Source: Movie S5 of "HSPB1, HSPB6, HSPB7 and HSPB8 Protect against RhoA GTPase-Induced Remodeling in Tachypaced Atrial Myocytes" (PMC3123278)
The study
The authors use HL-1 cells, a mouse atrial myocyte line, as a culture model for the fast beating of atrial fibrillation. They overexpress each of the ten human small heat shock proteins (HSPB1 to HSPB10) in turn, pace the cells electrically, and examine calcium transients, the actin cytoskeleton and RhoA signalling.

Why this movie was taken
It is one of a series with one movie per HSPB member, plus movies of normally paced (1 Hz) and tachypaced (4 Hz) cells. Here the cells were transiently transfected with HSPB3 and tachypaced at 4 Hz for 8 hours beforehand. They are loaded with the calcium dye Fluo-4 (green, brighter when calcium rises). According to the methods, live recording was done during 1 Hz stimulation at 37°C, on a Nipkow confocal system with a 40x objective. Single panel, 200 frames; the caption gives 2 ms between images. No clock or scale bar is printed.

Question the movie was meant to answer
What do calcium signals look like in HSPB3-overexpressing myocytes after 8 hours of fast pacing?

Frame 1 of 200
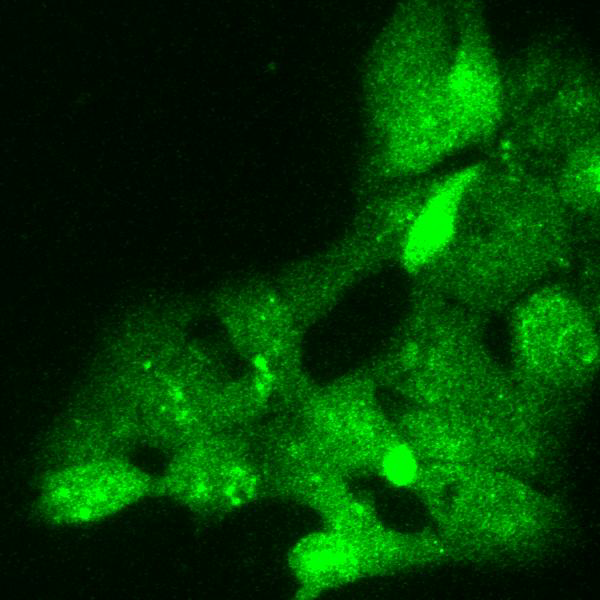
These HL-1 atrial myocytes form an island of joined cells, in which each electrical stimulus should trigger a shared calcium rise. Normally, depolarisation opens L-type calcium channels, and the entering calcium makes ryanodine receptors release more from the sarcoplasmic reticulum. SERCA and the sodium-calcium exchanger then clear it, while gap junctions help neighbours fire together. In earlier work on this model, hours of fast pacing shrink this transient, as in atrial fibrillation. The test is whether HSPB3, a small heat shock protein, preserves it. Transfection is transient and no marker identifies expressing cells, so they probably sit among non-expressing ones.

Most of the sheet now has low to moderate, fairly even Fluo-4 signal, which would fit calcium between beats, though one frame cannot separate rest from a weak transient. A spindle-shaped cell and a small round one are far brighter, to the point of saturation. They may be calcium-overloaded and stressed, but Fluo-4 is not ratiometric, so thicker cell bodies or heavier dye loading could also explain it. Bright specks in several cells are probably dye trapped in organelles. Dark gaps interrupt the sheet, so electrical spread may have to go around them. The coming frames must show whether the cells rise and fall together.

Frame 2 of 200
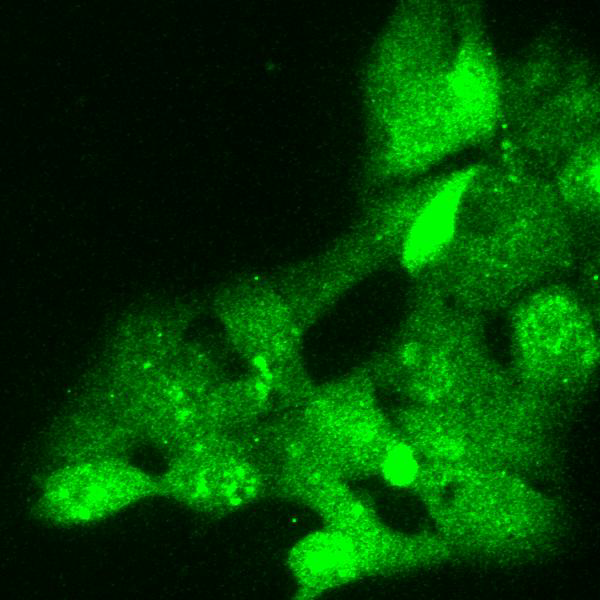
The island shows no calcium rise that can be told from a change in illumination. Fluo-4 brightens in every unsaturated cell at once, thick or thin, by a similar share of about 10–20%. A paced action potential, opening L-type channels and triggering ryanodine receptors, should instead raise calcium by amounts that differ from cell to cell, because dye load, sarcoplasmic reticulum content and capture differ. A uniform proportional step therefore fits brighter excitation better, although one interval cannot settle it.

The saturated area of the spindle cell also fills out, which a brighter exposure would produce by itself, and the gaps in the sheet keep their outlines, so there is no sign of shortening. At the captioned 2 ms per image all 200 frames would span only 0.4 s, less than one 1 Hz beat. Nothing here yet bears on HSPB3 protection.

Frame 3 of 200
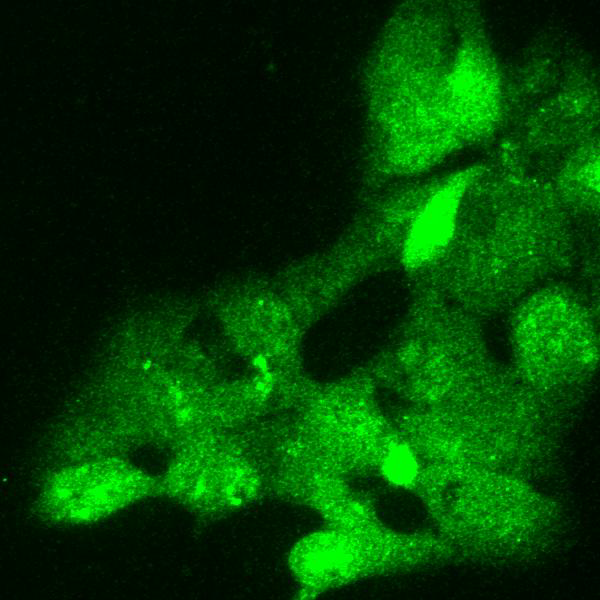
A few cells may be starting a calcium rise, hidden beneath a shared dimming. Fluo-4 falls by about 5–8% in the cells around the small round one, the rounded cell at the far side and the broad flat cell beside the spindle, which looks like last frame's uniform brightening reversing. The sheet just inward of the granule-rich cell on the lower margin instead gains about 4%, while that granule-rich cell and the large upper cell lose only 1–3%. Against the dimming, these three are rising. L-type calcium entry amplified by ryanodine receptors would raise some cells and not others if only some respond to the stimulus or retain releasable calcium.

It is only one frame, so the difference is tentative. The spindle cell's saturated area draws back with the shared dimming, and both bright cells are too saturated for calcium changes inside them to be read. No cell outline moves, so there is no sign of contraction.

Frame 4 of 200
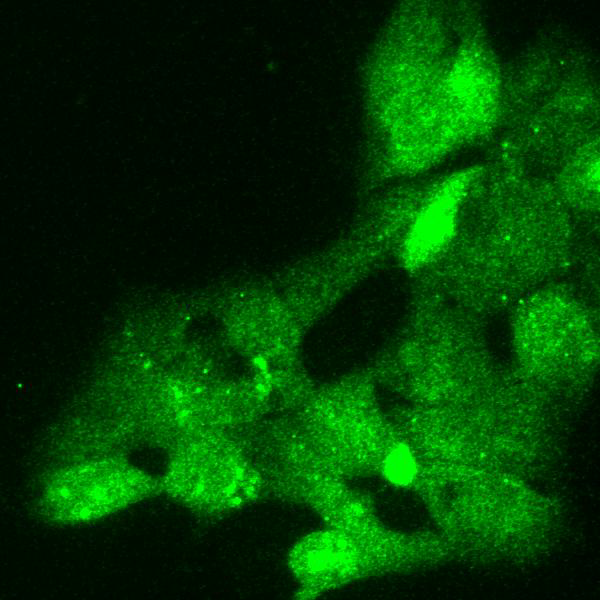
A paced-looking calcium transient has now risen in part of the island. The large upper cell, the granule-rich cell on the lower margin and the sheet just inward of it brighten slightly, while the cells around the small round one, the rounded far cell and the end cell of the lower margin dim by 7–12%. Once that shared dimming is allowed for, the three responders stand about 18–28% above their first frames and reach this level together within about two frames. That steep, simultaneous upstroke is what L-type calcium entry triggering ryanodine-receptor release should produce. The responders are separated by sheet that barely rises, so the field stimulus probably excites each directly; a wave crossing the whole island would light the cells between them.

The unresponsive cells may not be captured, or may have little releasable calcium left after fast pacing. An upstroke of two frames would last only 4 ms at the captioned rate, which is implausibly fast for Fluo-4 in these cells, so the true interval is probably longer.

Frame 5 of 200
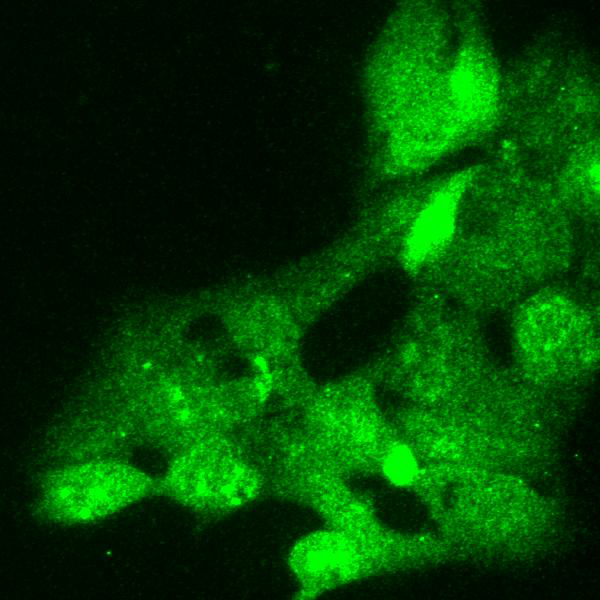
The calcium transient in the responding cells has reached its plateau. All cells brighten by about 6–11% in this frame, but the large upper cell, the granule-rich cell on the lower margin and the sheet inward of it no longer gain on the unresponsive cells. The shared step is therefore better read as excitation flickering than as more release. The early plateau means that ryanodine-receptor release has ended or is balanced by SERCA and the sodium-calcium exchanger, whose clearance should show next.

The cells around the small round one, the rounded far cell and the end cell of the lower margin still show little rise of their own. Response differs sharply between joined cells, as it might if capture, gap-junction coupling or sarcoplasmic reticulum calcium varied. HSPB3 expression could also vary in this transient transfection, but no marker tells which cells have it.

The spindle cell's thin upper tip may be beginning to dim. Its centre remains saturated, and neither it nor its neighbours visibly shortens.

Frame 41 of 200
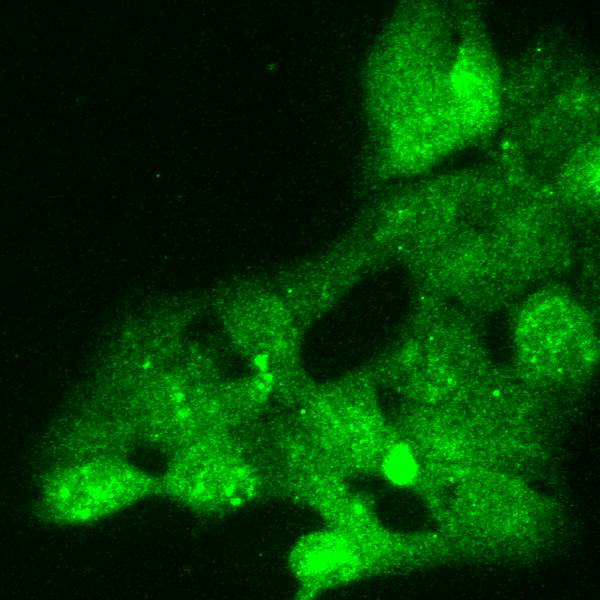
The island has completed one calcium transient and fired a second, in the same cells. In the large upper cell and the granule-rich cell, Fluo-4 fell to half its rise in about 10 frames, as SERCA and the exchanger would clear it, then jumped again over frames 33–34 and is now declining. The upstrokes are 30 frames apart. If they follow the 1 Hz stimulus, each frame is about 33 ms, not 2 ms, and half-decay takes about 0.35 s.

The spindle cell has meanwhile lost its exceptional signal. Its tips faded first, with a time constant near 0.3 s, and its centre more slowly, near 0.5 s, leaving an oval core that is now almost level with the sheet. Calcium in rat cardiomyocyte nuclei decays more slowly than in the cytosol (PMC10705675), so the lingering core is probably the nucleus and the episode the end of a large calcium load, although dye loss remains possible.

From about frame 32, a patch of the broad flat cell beside the spindle brightened to about 1.5–1.7 times its earlier level, with weaker spread around it. This local rise resembles spontaneous release or a short wave, and it outlasts the steep fall of a beat.

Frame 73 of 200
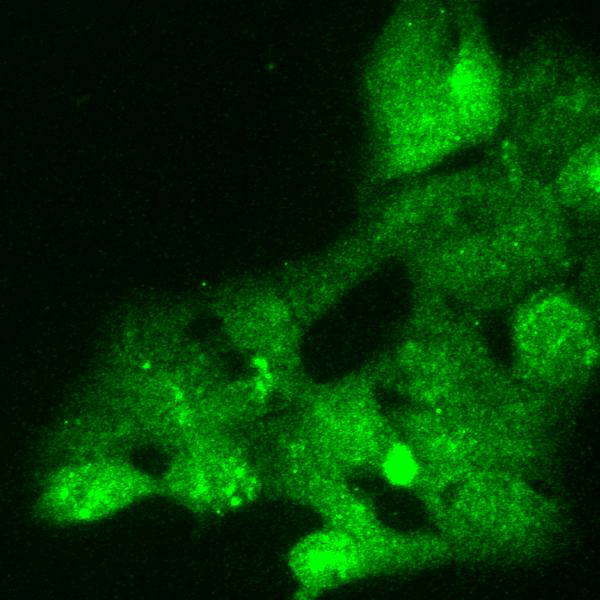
The island has fired its third calcium transient, on schedule: the upstroke falls at frames 63–64, 30 frames after the last, and by now it is decaying. It rises about 17–23% in the large upper cell, the granule-rich cell and the sheet inward of it, about 11% in the thin sheet toward the far tip of the island, and about 8% in the broad flat cell. The cells around the small round one hardly respond. A fixed interval with the same cells answering supports pacing capture, with ryanodine-receptor release and then clearance by SERCA and the exchanger. The brief dimming at this frame is shared equally by responders and non-responders and recurs about every four frames, so it is excitation flicker, not calcium.

The patch in the broad flat cell is still about 30% brighter at its centre, so this local calcium rise has lasted more than a second, longer than one beat. The spindle's site has sunk slightly below the surrounding sheet, and where its last bright core lay there is now a dim, nucleus-like oval. The cell therefore probably remains in place. The round cell stays saturated and unreadable.

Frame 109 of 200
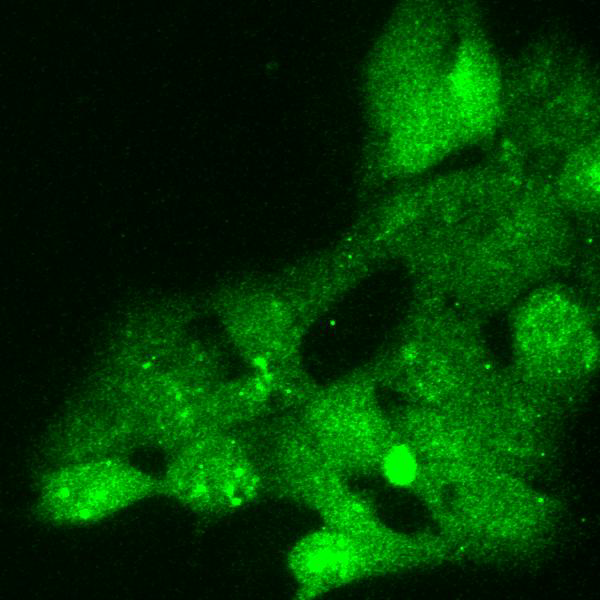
The island keeps its rhythm with a fourth calcium transient, rising around frames 93–94, about 19–22% in the strongest responders, and decaying here. Each rise falls back to the same resting level before the next, so release and entry are matched by clearance through SERCA and the exchanger, with no progressive overload and little bleaching. The cells around the small round one and the rounded far cell still rise by no more than about 2%, which is close to noise. The small brightening and dimming seen in all cells over the last few frames is the four-frame flicker.

The patch in the broad flat cell has returned to its earlier level, so its local calcium rise ended without spreading through the cell or its neighbours. The spindle's site stays dim, with at most a slight rise at the beat, and the round cell stays saturated. The gaps keep their outlines, so the transients bring no visible shortening.

Single-frame specks also appear in cell-free areas and are noise; the persistent granule clusters are better organelle candidates. HSPB3 protection still cannot be judged from these cells alone.

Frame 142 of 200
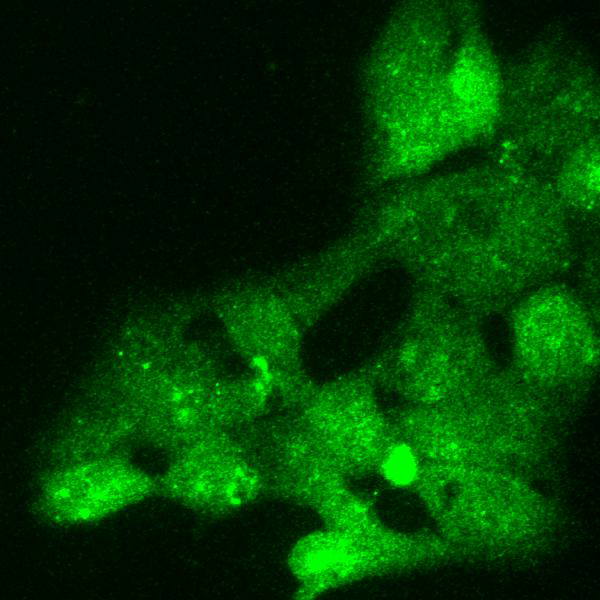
A fifth calcium transient has come and is well into its decline. Its upstroke at frames 123–124 is again 30 frames after the last, so the stimulus has captured every beat so far. The large upper cell rises less than before, about 14%, while the granule-rich cell and the sheet beside it keep about 19%. This smaller beat in one cell suggests that release varies from beat to beat there, perhaps with its sarcoplasmic reticulum load, but one beat is not calcium alternans.

The quick swing just before this frame involves responding and unresponsive cells in equal proportion, so it is flicker, not another beat. Underneath it, the true transient declines over hundreds of milliseconds, as clearance by SERCA and the exchanger would make it.

Resting signal and gap outlines are unchanged, so calcium is not accumulating and no shortening is evident. The spindle's site remains dim and the round cell saturated. Small transients confined to some cells would fit poor rescue by HSPB3, but unknown expression in each cell prevents that conclusion.

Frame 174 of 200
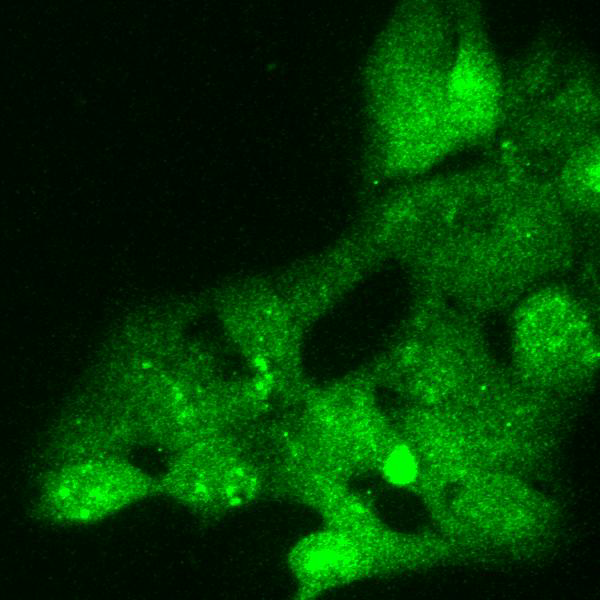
The sixth calcium transient, with its upstroke at frames 153–154, was the largest so far in the large upper cell, about 23%, and is now mostly cleared. That cell's reduced previous beat thus did not begin a failing trend. A longer-lasting store refill after weak release could explain the rebound, but this is a guess. The granule-rich cell and its neighbouring sheet rose about 19–20%, as before, and the upstrokes were again together to within about a frame, although weakly responding sheet lies between the two groups. Direct field stimulation of each cell explains that better than conduction across the whole island.

The last few frames' rise and fall occurs in every cell alike, including the rounded far cell and those around the small round one, which show almost no beat, so it is the recurring flicker. The pocket above the round cell does not change size in step with the beat, which leaves contraction undetected.

Resting signal is stable, arguing against progressive overload in most cells. The spindle's site stays dim and the round cell saturated.

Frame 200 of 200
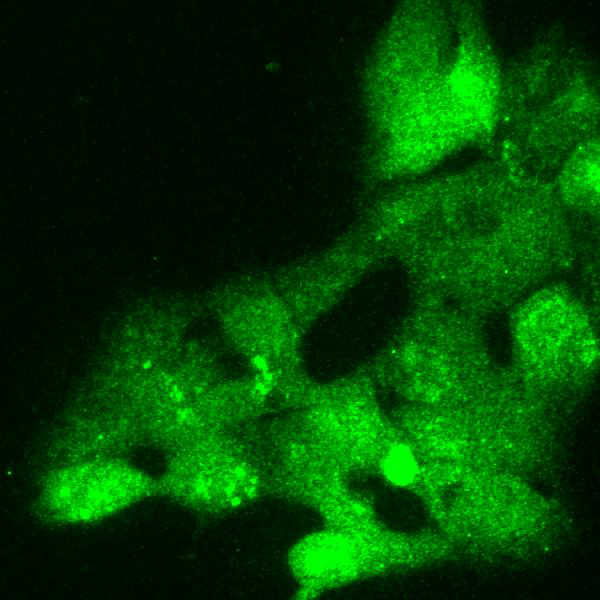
The movie ends as the seventh calcium transient decays, with its upstroke at frames 183–184, so the responding cells have fired every 30 frames throughout. The large upper cell, the granule-rich cell and the sheet inward of it rose about 16–18% and by the last frame have lost more than half of the rise, as SERCA and the exchanger return calcium to the same baseline as at the start. The cells around the small round one and the rounded far cell again hardly take part. The sharper swing over the last five frames is the four-frame flicker, because it is equally strong in these unresponsive cells.

No movement accompanies the transients: gap edges and cell texture stay in place between rest and peak. A calcium rise this small may bind too little troponin to shorten the cells visibly, or HL-1 myofibrils may be too sparse to move attached cells.

The spindle's site stays dim and the round cell saturated. Small, partial transients would fit little protection by HSPB3, but that needs paced controls and identified expressing cells.

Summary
HL-1 atrial myocytes should answer each stimulus with a calcium rise: L-type channels admit calcium, ryanodine receptors amplify it, and SERCA and the sodium-calcium exchanger clear it. Here, after 8 hours at 4 Hz, part of the island does so seven times, with upstrokes exactly 30 frames apart (frames 3–4, 33–34, 63–64, 93–94, 123–124, 153–154 and 183–184). The large upper cell, the granule-rich cell on the lower margin and the sheet beside it rise about 14–23% in about two frames and fall halfway in about 10, always to the same baseline. Thin sheet elsewhere rises 4–13%, and the cells around the small round one and the rounded far cell about 2% or less. No shortening is visible.

If the rhythm is the 1 Hz stimulus, a frame lasts about 33 ms and the movie 6.7 s; the caption's 2 ms would mean an implausible 17 beats per second. A faster swing about every four frames affects all cells equally and also runs through the control movies, so it is illumination or camera flicker.

Two local events do not follow the beat. A saturated spindle-shaped cell fades into the sheet over about 40–60 frames, tips first. From frame 32, a patch in the broad flat cell beside it brightens to about 1.5–1.7 times its earlier level and subsides by about frame 80.

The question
The movie answers it for this field. After 8 hours of fast pacing, HSPB3-transfected myocytes keep a regular 1 Hz calcium rhythm on a steady baseline, but the transients are small and limited to some cells (all seven beats, for example frames 33–41 and 183–200). Averaged over the sheet, the rise is about 7% of baseline. Measured the same way, it is about 150% in the normally paced movie, 31% in the tachypaced one, 23% with HSPB2 and 58% with HSPB6.

This field therefore gives no sign that HSPB3 preserves the transient. It cannot prove the lack of protection: each condition is one field, expressing cells are unmarked, dye loading differs and the brightest cells are saturated. Tachypacing is known to cause calcium-transient loss in HL-1 cells (PMC7795054). Many fields with marked expressing cells would be needed.

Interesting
1. Strong responders are separated by joined cells that barely respond, yet rise within about a frame of each other. The field stimulus probably excites each directly, while the silent cells are uncaptured, depleted of stored calcium or poorly loaded. Confidence is high in the pattern, low in the cause. Voltage dye, a caffeine pulse to empty the stores and connexin staining would separate these.

2. The spindle cell's centre fades more slowly than its tips (about 0.5 against 0.3 s), and a dim nucleus-like oval remains where the last bright core lay. This suggests a calcium load clearing from cytosol before nucleus in an intact cell; nuclear calcium decays more slowly in rat cardiomyocytes (PMC10705675). A thicker centre or dye loss could mimic it. Confidence is moderate. A nuclear stain, a ratiometric dye and a membrane-integrity dye would test it.

3. The local rise in the broad flat cell begins near the second beat but outlasts it by more than a second and stays local. It may be spontaneous release or a short wave, perhaps in a stressed region; its link to the spindle's decline is a guess. Confidence is high that it is local, low in its source. Blocking ryanodine or IP3 receptors would tell.

